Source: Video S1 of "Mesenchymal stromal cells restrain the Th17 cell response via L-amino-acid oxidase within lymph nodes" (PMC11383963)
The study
The authors inject human umbilical cord mesenchymal stromal cells (MSC) into mouse models of autoimmune disease, track where the cells go, and test how they affect immune cells.

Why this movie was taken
It is part of the live tracking of injected MSC. C57BL/6 mice received imiquimod cream on the skin daily to induce psoriasis-like disease; 8 × 10^5 MSC were given by tail vein on day one. The inguinal lymph node of an anaesthetised mouse was surgically exposed and imaged by intravital two-photon microscopy (20× water objective), 2 h after MSC injection. MSC carry red fluorescent protein (570-620 nm channel); blood vessels were contrasted with injected Evans blue or anti-CD31 antibody (619-676 nm channel); which one was used here is not stated. The display colours are not explained: the frames show red and green, and probably red is the vessel contrast and green the MSC, but this is unsure. Single panel; no clock, scale bar or frame interval given.

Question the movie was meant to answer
Can injected MSC be seen in the blood vessels of the node at this time, and if so, where are they and how do they behave?

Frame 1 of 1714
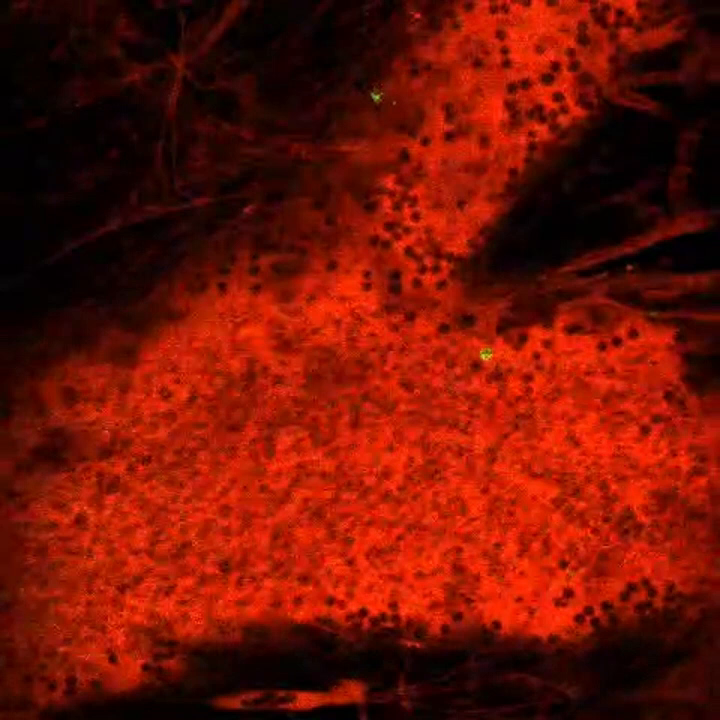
The system is a blood vessel of the inguinal lymph node, probably a large venule or small vein where a side branch joins the trunk. The contrast fills the lumen rather than outlining endothelium, which favours Evans blue bound to plasma albumin over anti-CD31. Blood cells exclude the dye: the fine dark mottling in the trunk is probably crowded red cells, and the larger, round dark bodies are probably leukocytes. Many of these line the wall and the branch junction, as expected of marginated cells. In inflamed venules generally, selectins support rolling and integrins firm arrest, but one frame cannot show whether these cells roll, adhere or drift past, or whether imiquimod caused this pattern.

The experiment asks whether MSC, given by tail vein two hours earlier, reach this vessel and then flow, adhere or exit. Known work shows most intravenous MSC lodge first in lung capillaries, so few should arrive. Three compact bodies carry the probable MSC signal: one lies over the lumen just below the junction, one in dimmer tissue beside the branch, possibly extravascular, and a fainter one at the trunk's edge beyond the fork. The two brighter ones are about as large as the dark leukocytes, whereas cultured umbilical cord MSC average about 16 µm, though some are as small as 6 µm (PMC8832832). Small MSC, fragments, MSC material inside phagocytes or autofluorescent cells therefore all remain possible. Their movement is not yet known.

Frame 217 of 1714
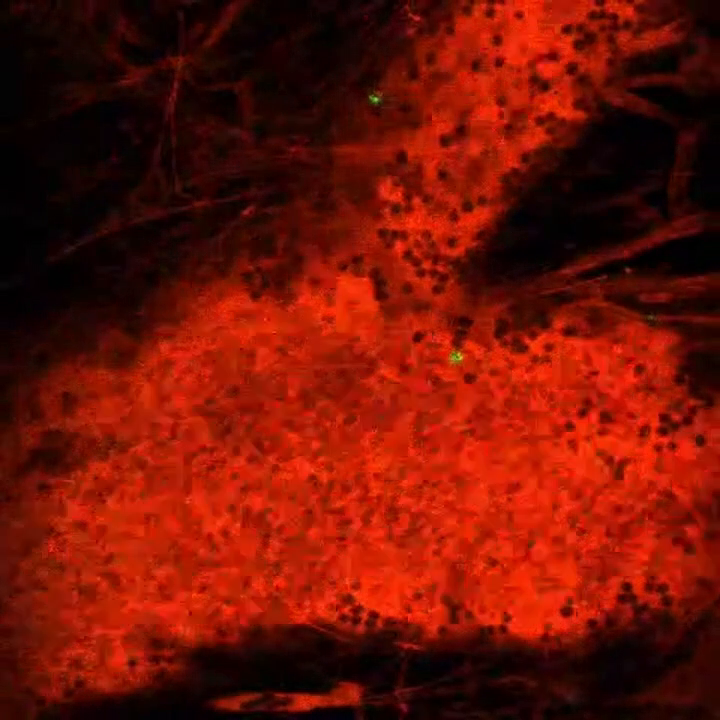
The signal-bearing body in the lumen is held back at the vessel wall instead of travelling with the blood. It creeps only two to three of its own diameters along the trunk, just below the branch mouth, while the red-cell texture around it is replaced from one recorded view to the next, as expected of moving blood. Its signal fades and recovers repeatedly, about every 31 frames, together with a widening of the lumen section. This regular depth cycle probably comes from breathing. Slow rolling or crawling fits the motion best, with adhesion bonds forming and breaking, but the frames cannot separate the two, and flow direction is unknown.

The body beside the branch hardly moves, consistent with a cell in the tissue or one firmly arrested; an autofluorescent resident cell remains possible.

Leukocytes still crowd the walls and junction. Compared at the same phase of the depth cycle, most in the branch mouth keep their places from one cycle to the next, consistent with firm adhesion, although the pattern changes slowly as some cells move or exchange. Much of their apparent rearrangement is therefore depth. Neither marked body is seen crossing the wall, and their identity as intact MSC remains unproven.

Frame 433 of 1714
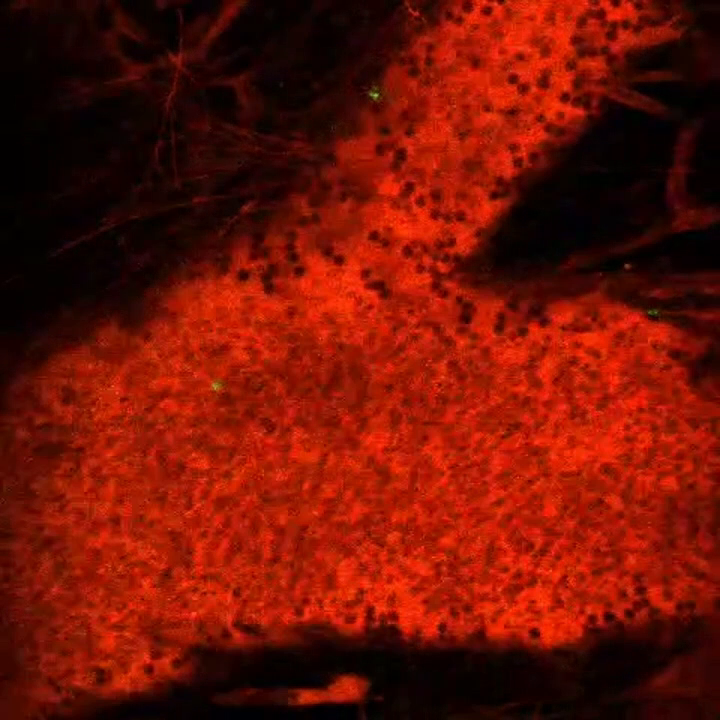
The signal-bearing cell in the trunk alternates between creeping and one fast run. It gains less than one of its own diameters for nearly half of the interval, then covers about seventeen within some 60 frames, along the trunk and away from the branch mouth, and afterwards slows to about two diameters over a similar period. It can be followed through the run from one recorded view to the next, moving by up to about four diameters at a time, so this is one cell and not a second arriving as the first left. The red-cell texture is wholly replaced between such views, so the cell probably travels much more slowly than the blood: fast rolling on few bonds fits better than release and recapture, and steady crawling becomes unlikely. Its direction is probably downstream, fitting a confluence of venules.

The cell dims in each cycle when the focal plane cuts a wider branch lumen, then brightens when the lumen narrows. It therefore probably rides the vessel's roof or floor, which explains slow travel apparently mid-lumen.

The body beside the branch stays put, but in wider sections the lumen reaches close to it, so perivascular or wall attachment is plausible. Most leukocytes in the branch mouth again keep their places between cycles, with slow turnover, and neither body is seen crossing the wall.

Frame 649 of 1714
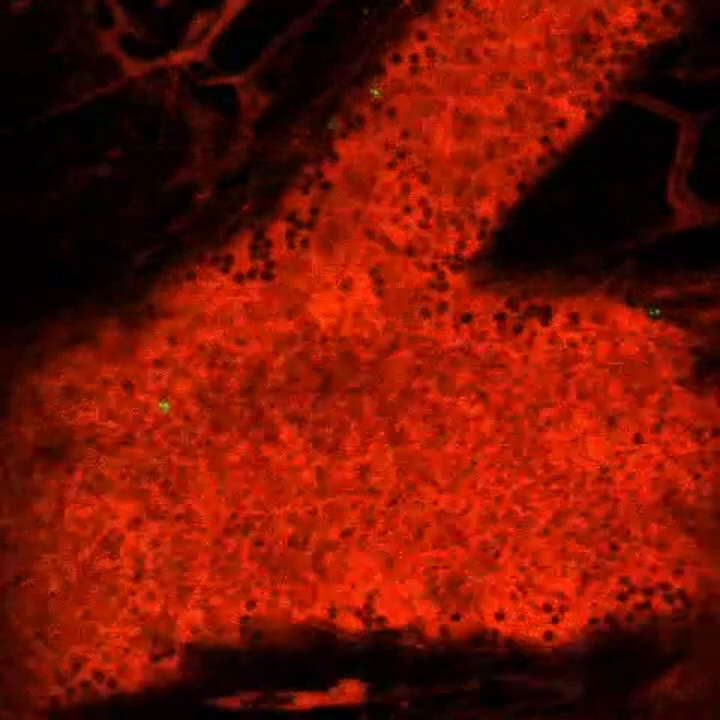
The signal-bearing cell stays bound to the vessel wall and keeps moving the same way along the trunk, away from the branch mouth. It advances about three of its own diameters, nearly stalls for about half of the interval, then moves one or two more. With no long run this time, it fits slow rolling with pauses, bonds at the trailing edge failing while new ones hold; stepwise crawling remains possible. The red-cell texture around it still changes completely, so flowing blood probably supplies the push.

The cell continues to fade in each depth cycle when the branch lumen is widest and to brighten as the lumen narrows, supporting a place on the vessel's roof or floor.

The body beside the branch has not moved, and in wide sections the lumen edge reaches it, favouring attachment at or just outside the wall. The third body, at the trunk's edge beyond the fork, also stays where it has been from the start, and is brightest in the wider sections. Such fixed signals could be arrested MSC, phagocytes holding MSC material or autofluorescent perivascular cells. Most leukocytes in the branch mouth keep their places between cycles, with slow turnover, and no marked body is seen crossing.

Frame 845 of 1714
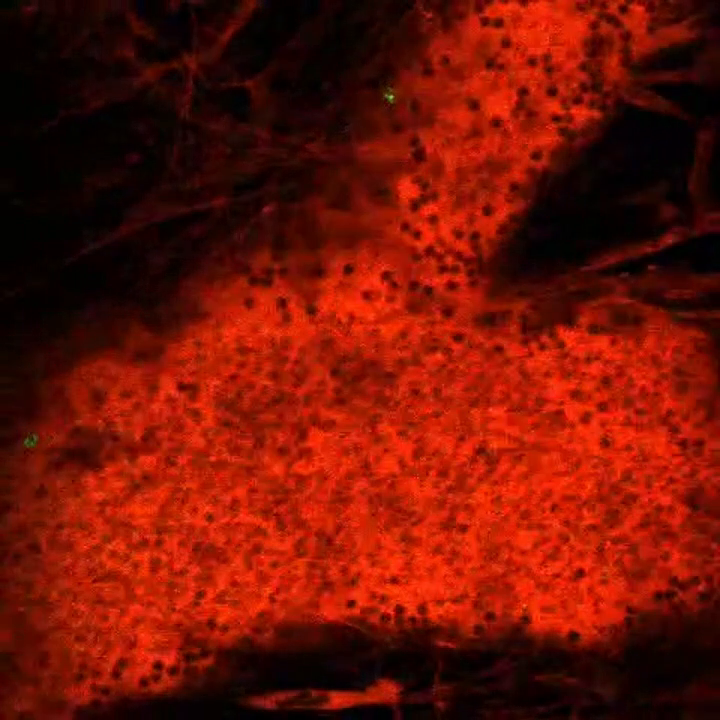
The signal-bearing cell in the trunk keeps rolling the same way and moves faster, in bursts, as it nears the far margin of the trunk. It advances only about three of its own diameters in the first half. It then makes two quick advances of about three and four diameters, each within a few recorded views, separated by slower travel of about another three. Bursts of this kind suggest that several bonds fail together and then re-form, or that shear is stronger here, which makes steady crawling less likely. It ends dimmer and ring-like in a weakly contrasted zone; since it is still travelling along the trunk, it is probably leaving focus at the vessel edge, and this does not show exit.

The body beside the branch stays fixed and bright while the filled lumen draws back from it. The focal plane has probably shifted, as nearby fibres come into view, so the earlier apparent contact with the lumen depended on depth; a perivascular position gains some weight. The third body fades in place, probably for the same reason. Leukocytes now dot the whole branch width, perhaps wall-bound cells seen face-on.

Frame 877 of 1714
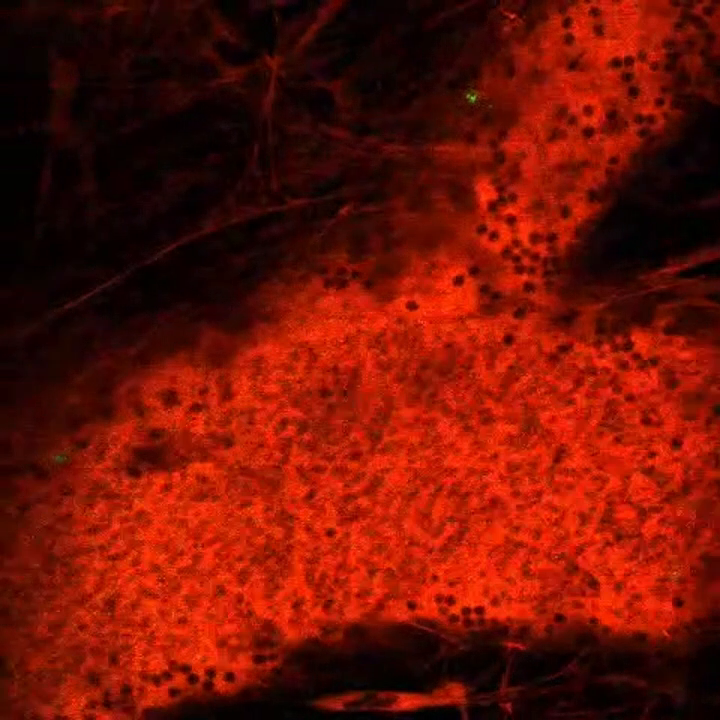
The signal-bearing cell in the trunk is braking: measured against the fixed body beside the branch, it travels another three to four of its own diameters in the same direction. About half of that comes in the first third of the interval, then it creeps. Slow rolling fits, with adhesion bonds probably outlasting the pull of the flow again; weaker shear at this margin could also slow it. It has not arrested, and its dim ending is probably defocus, not exit. The whole field shifts, so apparent cell motion must be read relative to tissue.

A brief depth change supports my guess about the branch leukocytes. When the filled lumen widens, they lie mostly along its edges; when the shallower view returns, they again dot its width, as expected of cells coating a curved wall. In the wide section the lumen again reaches the fixed body, so that body lies at or just outside the wall, and I cannot favour a perivascular site over luminal arrest.

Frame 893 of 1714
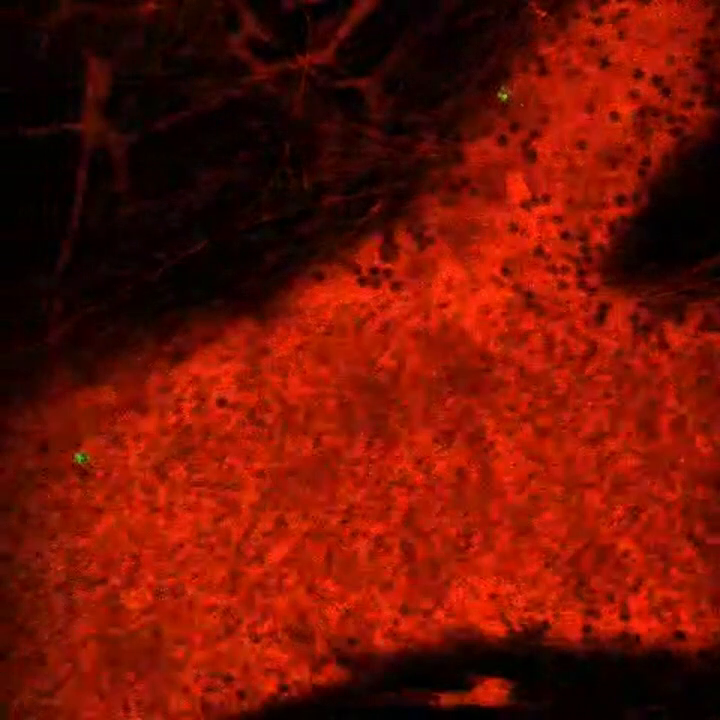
The signal-bearing cell in the trunk is now almost held at the wall. Measured against the fixed body beside the branch, it gains less than one of its own diameters in the same direction, mostly mid-interval. This continues its braking and probably reflects adhesion bonds turning over slowly under the flow, though weaker shear at this margin could also explain it. Some consecutive views look like repeats, so the lack of movement at the end does not prove arrest. As the lumen section widens, the cell brightens and lies inside the filled margin, supporting my reading that its dimming was defocus, not exit.

Leukocytes can be followed over this short step. A tight group on the trunk's wall near the fork, and several in the branch mouth, keep their arrangement while shifting with the tissue. At least these cells are firmly adherent or moving very slowly.

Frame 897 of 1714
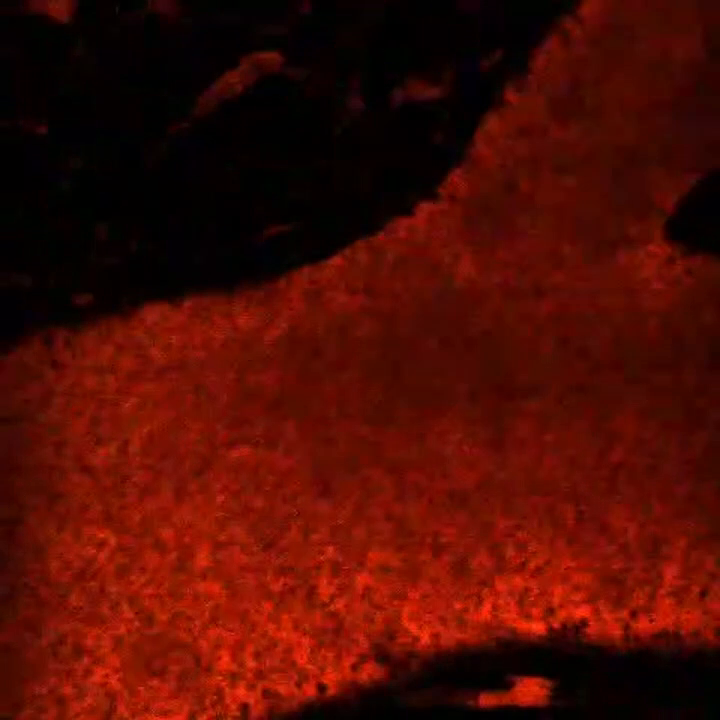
The vessel is now cut at a different level, probably deeper, so the loss of both signal-bearing bodies does not show that they detached or left. They disappear in one step together with the leukocytes that dotted the branch, while the lumen widens to a sharp edge and its interior dims, as expected when overlying blood absorbs and scatters light. A jump in recording time is also possible, so the rolling cell's track is interrupted here.

This level supports my guess that the rolling cell and most branch leukocytes were near the vessel's roof, although weaker contrast could hide some cells. After correcting for the tissue shift, the fixed body's former position falls over the wider lumen, so it probably sat on or just above the sloping roof, on either side of the wall.

A leukocyte cluster on the trunk's opposite wall keeps its position relative to the tissue, consistent with firm adhesion. Afterwards, nothing visibly changes.

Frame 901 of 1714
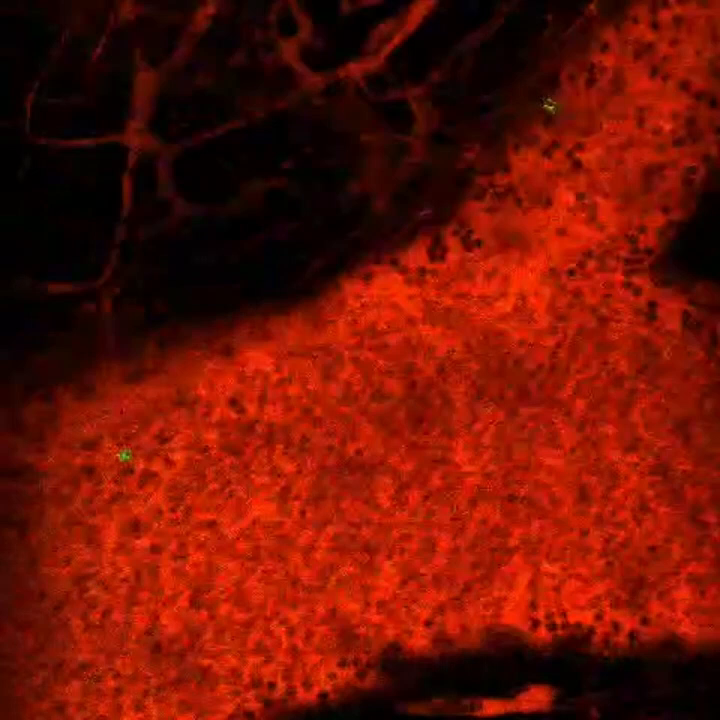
The vessel is probably cut nearer its roof again, and both signal-bearing bodies are back, so their disappearance was a loss of optical section, not detachment or exit. The return is abrupt, after a single recorded deep view, and brings back the leukocytes dotting the branch, which strengthens the view that these cells coat the upper wall. The body inside the trunk's far margin lies within about one of its own diameters of the rolling cell's last place, measured against the body beside the branch, so it is almost certainly the same cell. A short jump in recording time remains possible, so its speed across the gap is uncertain.

The body beside the branch is again in the dim rim at the wall, consistent with a fixed position. Its signal is mixed with the vessel-contrast channel, whereas the trunk body's is nearly pure despite the surrounding dye. Broad autofluorescence or a perivascular phagocyte that took up dye therefore becomes somewhat likelier for it, though bleed-through could mislead.

A branching capillary network fills with contrast beside the trunk; some of the "fibres" I mentioned earlier were probably such capillaries. No marked body is visible in them.

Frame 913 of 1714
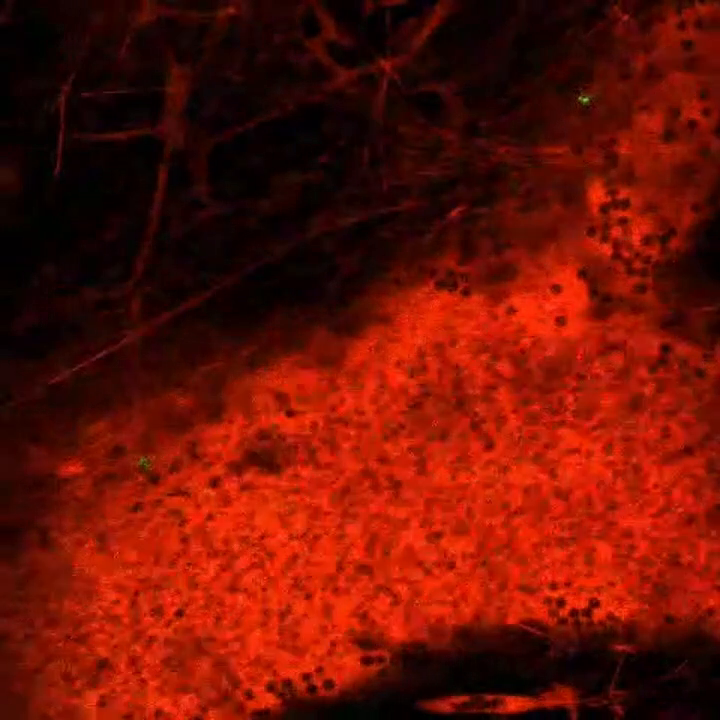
The rolling cell makes one short advance and is then held at the trunk wall. Measured against the fixed body beside the branch, it gains about one of its own diameters in the usual direction, nearly all at the start, and then almost nothing. This fits bonds giving way briefly and re-forming. However, the advance coincides with a change of optical level that shifts the tissue unevenly, so part of it may be apparent.

The section is probably shallower still: the lumen draws back, the branch narrows, and a long, straight strand, perhaps a capillary or connective-tissue fibre, appears beside the trunk. Leukocytes stand out in the branch mouth and near the fork, largely keeping their arrangement once the level settles, as expected of firmly adherent cells on the upper wall.

The fixed body stays bright in dim tissue clear of the filled lumen, giving a perivascular site slightly more weight. Its signal now carries less vessel contrast, so I gave that mixing too much weight as evidence for autofluorescence or dye uptake.

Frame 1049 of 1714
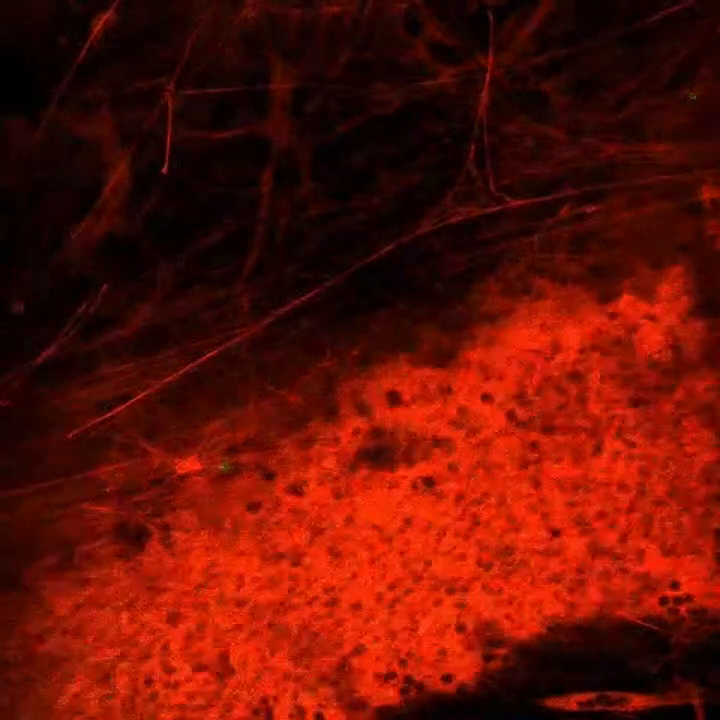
The rolling cell was paused rather than arrested: it creeps on along the trunk wall in its usual direction, away from the branch. It gains about three of its own diameters against the fixed body beside the branch, fairly evenly until most of the interval has passed, then stalls. Its approach to a stationary, star-shaped contrast-filled structure near the wall confirms real movement despite large tissue drift. Adhesion bonds probably turn over slowly under weak shear at this margin, though crawling at this pace is again hard to exclude.

In one deeper section, the cell brightens just inside the filled lumen. In the shallower views it dims in the rim beyond, so its final position shows optical level, not exit.

The opposite wall's leukocyte groups travel with the tissue, consistent with firm adhesion. The long strand now looks thin, straight and branching, more like a connective-tissue fibre than a capillary. The star-shaped structure could be a dye-laden perivascular macrophage, but this is a guess.

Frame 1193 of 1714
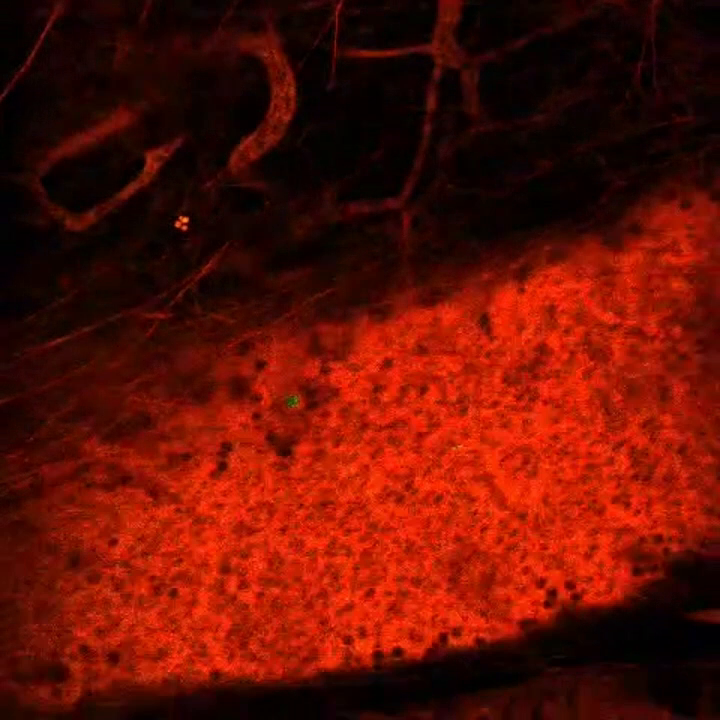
The rolling cell creeps, then slips, then is held again, always in its usual direction away from the branch. Measured against the stationary, four-lobed bright body among the capillaries, it first gains about two of its own diameters in all. It then covers about five between one recorded view and the next, passes the star-shaped structure, and creeps less than one diameter over the rest of the interval. The bonds probably failed together under the flow before new ones formed, which again favours intermittent rolling over crawling; a gap in recording time could exaggerate the burst.

The cell now sits among dark leukocytes, inside the edge of a deeper, wider section, so it is probably still in the lumen. The star-shaped structure stays fixed and vanishes at this depth, as expected of something at or above the vessel's roof. Leukocyte groups on the opposite wall still travel with the tissue, consistent with firm adhesion.

The four-lobed body carries both signals and never moves, so it is probably an autofluorescent or dye-laden cell rather than a second MSC.

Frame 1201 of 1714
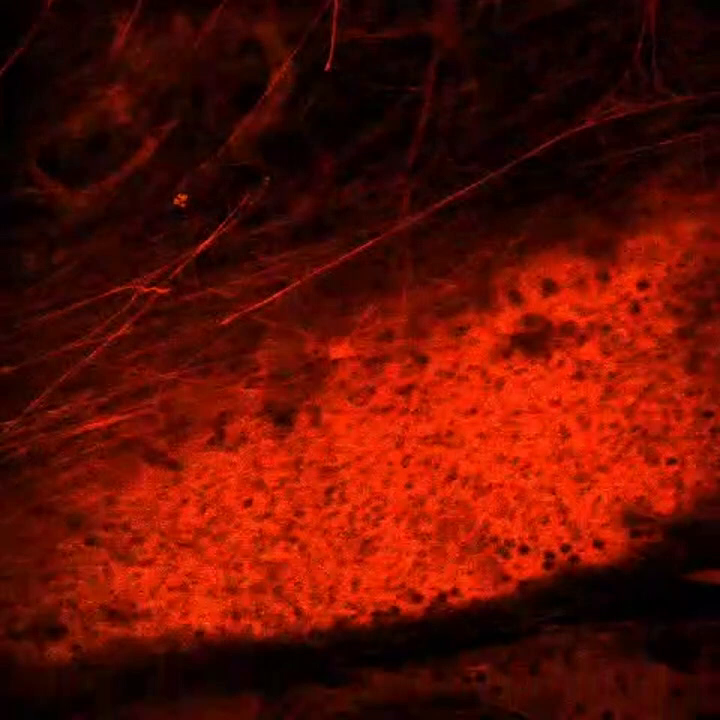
The rolling cell is lost from view, but this interval gives no evidence that it detached or crossed the wall. It vanishes in one step as the section becomes shallower: capillaries dim, the long strand and star-shaped structure return, and the filled lumen draws back. Measured against the four-lobed body, its last site now falls in the dim rim outside the filled section, so it probably lies just below this plane, on the sloping roof. It stayed visible in earlier shallow views, however, so release into the flow remains possible, and a recording gap could hide it.

Larger dark bodies, probably leukocytes, now stand out along the lumen edge further up the trunk, as expected of cells coating the roof. On the opposite wall, a core group of leukocytes largely keeps its arrangement while shifting with the tissue, consistent with firm adhesion. Others appear beside it late, either newly arrived or newly in focus.

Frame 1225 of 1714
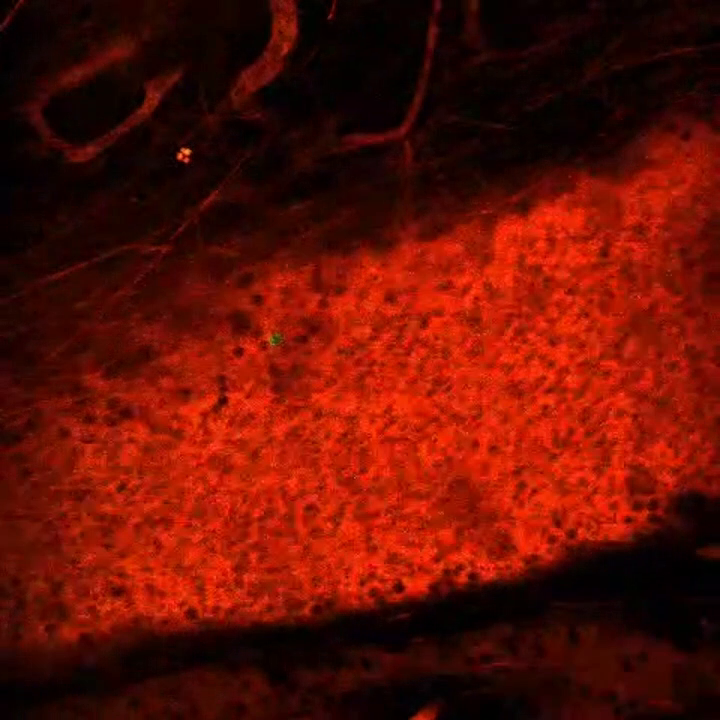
The rolling cell was still held near the vessel wall: it returns close to its last site, inside the lumen margin among dark leukocytes. A faint trace of its signal shows in the dim rim before the section deepens. The signal then strengthens as capillaries sharpen and the long strand and star-shaped structure disappear. Its loss was therefore most likely optical, and the release into flow I left open is now unlikely, although a replacement cell cannot be strictly excluded. Measured against the four-lobed body, it lies about two of its own diameters further on in its usual direction than when last seen, with little gain at the end. It therefore probably kept creeping while out of focus, consistent with adhesion bonds turning over slowly under flow.

The large dark bodies further up the trunk, and a broader dark patch beside them, vanish as the lumen fills out, supporting leukocytes on the roof; the patch may be a leukocyte clump or wall tissue dipping into the section. The tight leukocyte group on the opposite wall also thins out, probably through the depth change, so this does not show detachment.

